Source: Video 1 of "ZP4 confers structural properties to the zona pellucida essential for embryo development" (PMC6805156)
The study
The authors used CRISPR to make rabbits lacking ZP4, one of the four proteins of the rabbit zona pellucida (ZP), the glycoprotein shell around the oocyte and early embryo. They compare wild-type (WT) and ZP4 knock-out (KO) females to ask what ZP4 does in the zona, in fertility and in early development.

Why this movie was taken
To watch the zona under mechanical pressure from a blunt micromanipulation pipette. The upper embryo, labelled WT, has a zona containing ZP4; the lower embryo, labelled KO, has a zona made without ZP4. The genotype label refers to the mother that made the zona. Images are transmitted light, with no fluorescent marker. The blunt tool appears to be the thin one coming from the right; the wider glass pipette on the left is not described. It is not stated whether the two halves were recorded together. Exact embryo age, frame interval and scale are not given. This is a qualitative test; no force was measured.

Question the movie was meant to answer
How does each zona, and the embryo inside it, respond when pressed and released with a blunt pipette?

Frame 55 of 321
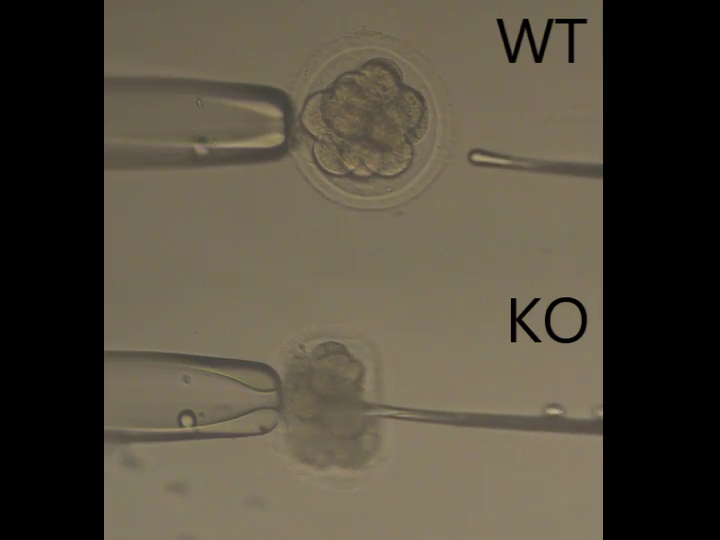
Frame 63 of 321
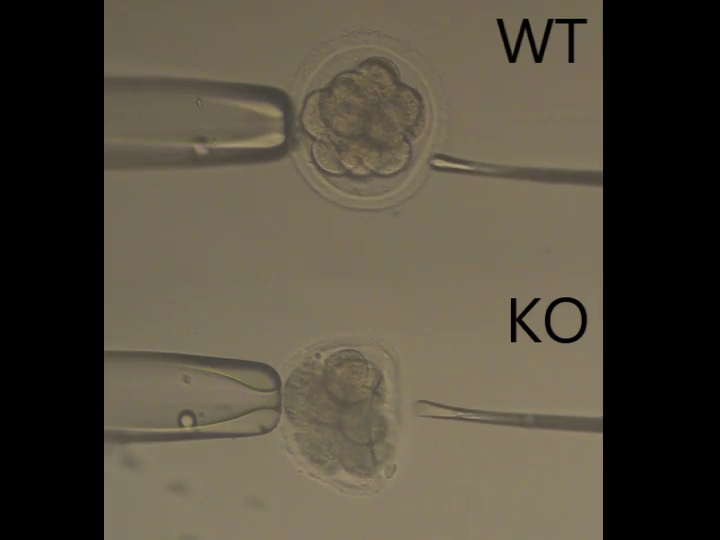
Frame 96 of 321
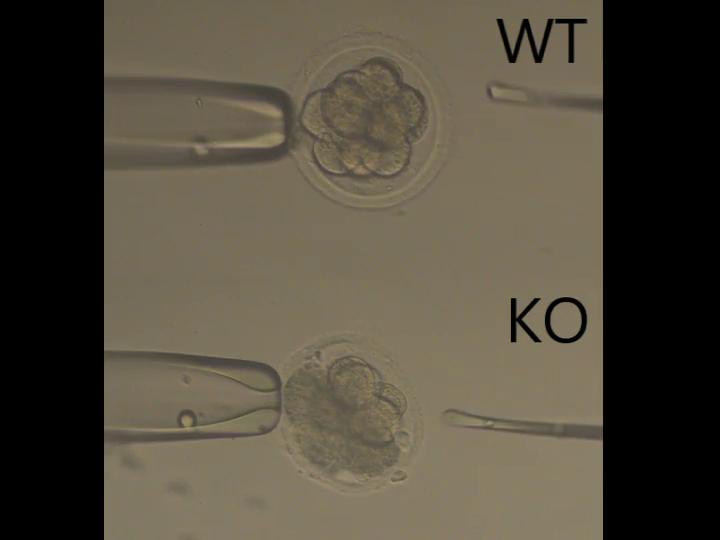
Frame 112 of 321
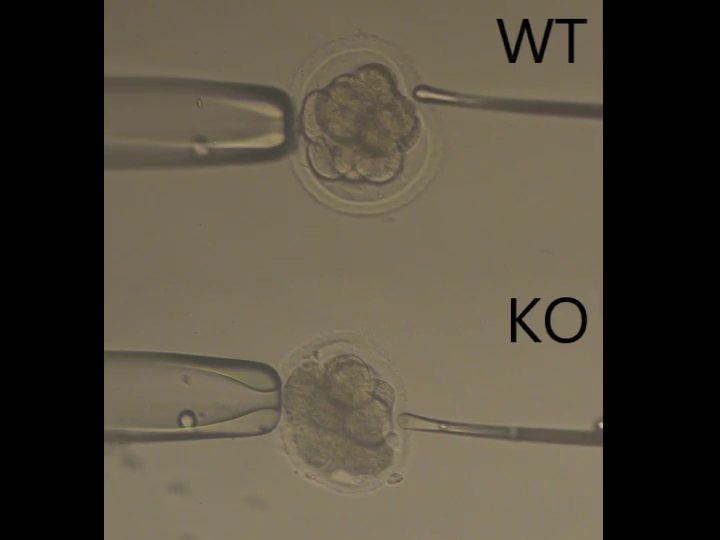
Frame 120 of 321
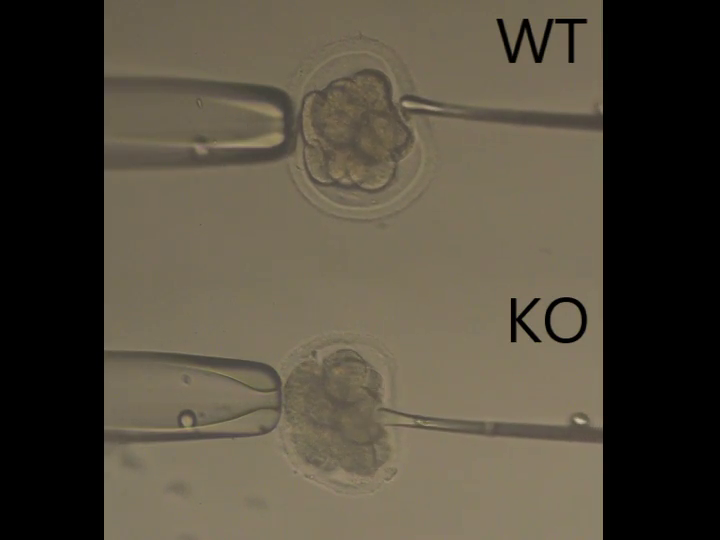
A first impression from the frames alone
Two-stage KO recovery: fast partial rebound, flat creeping state, then late outward swing, with a shorter delay each cycle. Seen: after release the KO wall follows the tip part of the way, stays in a D-shaped profile while creeping outward, then swings out to a slightly oval shape. Per the notes, the slow stage lasts about 21, 10 and 7 frames in turn. WT re-rounds as the tool leaves, even after its sharp folds. Inference: a thin or weakly cross-linked shell may have a nearly stable flattened state and snap out once fluid inflow, cell rebound or slow matrix relaxation carries it past a threshold. The shortening could be mechanical conditioning of the remaining ZP network, so loss of ZP4 might change recovery dynamics as well as stiffness. The KO presses were deeper and longer, and holding suction is unknown.

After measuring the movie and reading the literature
Zona lacking ZP4 lingers dented, then swings out
In one rabbit embryo whose egg coat lacks ZP4, the pressed coat stayed flattened for a moment after the tool let go and then sped up into its round shape in two of three releases, whereas one normal, less deeply pressed embryo simply followed the tool back in five of six releases.

What cannot be tested comes first. There is one KO and one WT embryo, no force, no depth-matched WT and no emptied zona. The movie can show how these two recover, not why.

In 2 of 3 KO releases the wall returns in a slow stage, then accelerates. After press 1 it stays flat while the tool moves well clear, creeps at about 0.3-0.5 px per unique frame, rises to 2-3 px per frame and stops within about a frame. Press 2 repeats this with a shorter plateau, the tool just parting at its start. Press 3 hardly has a plateau; tool proximity and refocusing confound it. Five of six WT releases follow the tool back without such a stage, even from local offsets of 20-23 px. The sixth slows and then jumps, but the whole embryo shifts by several pixels there. The same test in KO finds 0.3 px or less at the left side, so the KO swing is a shape change.

A closing dent in a soft shell would behave this way: the drive is weak while the dent is broad and grows as it shrinks. Models of viscoelastic shells describe creep followed by delayed return, and the zona is both porous and viscous. I give this about 50%, as inference. The main rival is the cells, whose flattened faces and crease persist through the delay and vanish with the swing.

The delays of about 21, 11 and 7 file frames are correctly counted but do not establish conditioning. Averaged over four heights, presses 1 and 2 take nearly equal time from the same offset (11 and 10 unique frames), suggesting press 1 merely began further in. Yet at other heights the three presses begin alike, so that account is incomplete too. Cell packing also changed after press 1.

Nor is ZP4 shown to be the cause: KO was pressed further, and WT never freed itself from a comparably broad dent. The paper says that WT recovers quickly and KO deforms easily, without measurements. Its figures show a thinner, more porous zona and crushed zonae in vivo, which make a lingering dent relevant but do not establish it.

Deciding test: several intact and emptied WT and KO zonas, pressed to matched depth and time, with quick tool withdrawal and known holding pressure.

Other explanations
1. Blastomeres set the pace by re-rounding or slipping. For: flattened faces and a crease persist through the slow stage and vanish with the swing; a vesicle absent in frame 1 is present after press 1. Against: all four heights stop nearly together. About 25%; the separating test, an emptied zona, cannot be run.
2. Depth of pressing, not genotype. Tip entry read by eye: KO about 57-79 px, WT at most about 48 px. Partial test run: WT local offsets of 20-23 px, at or above the KO offsets, still return with the tool (rows 112 and 165). But the WT wall was guided by the tool and the fold was narrower, so it is not a true match. Press 3 was deeper than press 2 yet quicker, which argues against depth alone. Not excluded, and it removes the ZP4 claim.
3. Tool adhesion or flow: possible for press 3 and the start of press 2; not for the press 1 swing. About 10%.
4. Whole-embryo shift when the tool lets go: real in WT release 6 (10.8 to 3.2 px), absent in KO (0.3 px or less at the left). About 3%.
5. Holding suction: holder image constant, pressure itself invisible. About 5%.
6. Focus: blur at release, recovered by about frame 62 in press 1 and steady through the swing; not settled in press 3. About 5%.
7. Duplicate frames: change counts by one in six only.
8. Simple exponential viscoelastic recovery: does not fit KO presses 1-2; not excluded for WT.

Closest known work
Nearest, opened: PMC9922547, pseudo-bistability of viscoelastic shells. Same: unloaded creep, then a delayed fast return. Differs: theory for pressure-loaded ellipsoidal shells, with a delay that grows with holding time; no egg coat in the passages read.
Opened: PMC7979617, visco- and poroelastic zona, with fast fluid flow and slow glycoprotein relaxation. Same: a dissipative zona. Differs: compression and indentation of oocytes, with no delayed return after release in the passages read.
Opened: PMC6805156 (source), quick WT recovery and easy KO deformation.
Abstract openings only, not opened: PMC6626044 (ZP1 cross-linking), PMC8494380 and PMC11838009 (stiffness or deformability measurements).
What is left as new: a measured slow-then-fast return of a ZP4-less zona, in one embryo.

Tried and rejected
Outer-edge thresholding hopped between zona edges and was replaced by template tracking. A brightness-peak jump at the swing has a mirror jump on loading, so it is not counted as snapping. Steady shortening by conditioning was reduced, and so was my own start-position account. My earlier statement that no WT band slows then speeds up is withdrawn: release 6 does, with a whole-embryo shift. Holder change, rigid shift and duplicate frames rejected as causes in KO press 1. Phase correlation at the KO top gave erratic values while that region was deforming, so only the left region is used. Searches returned no egg-coat report of delayed snap recovery; they match titles and abstracts only.

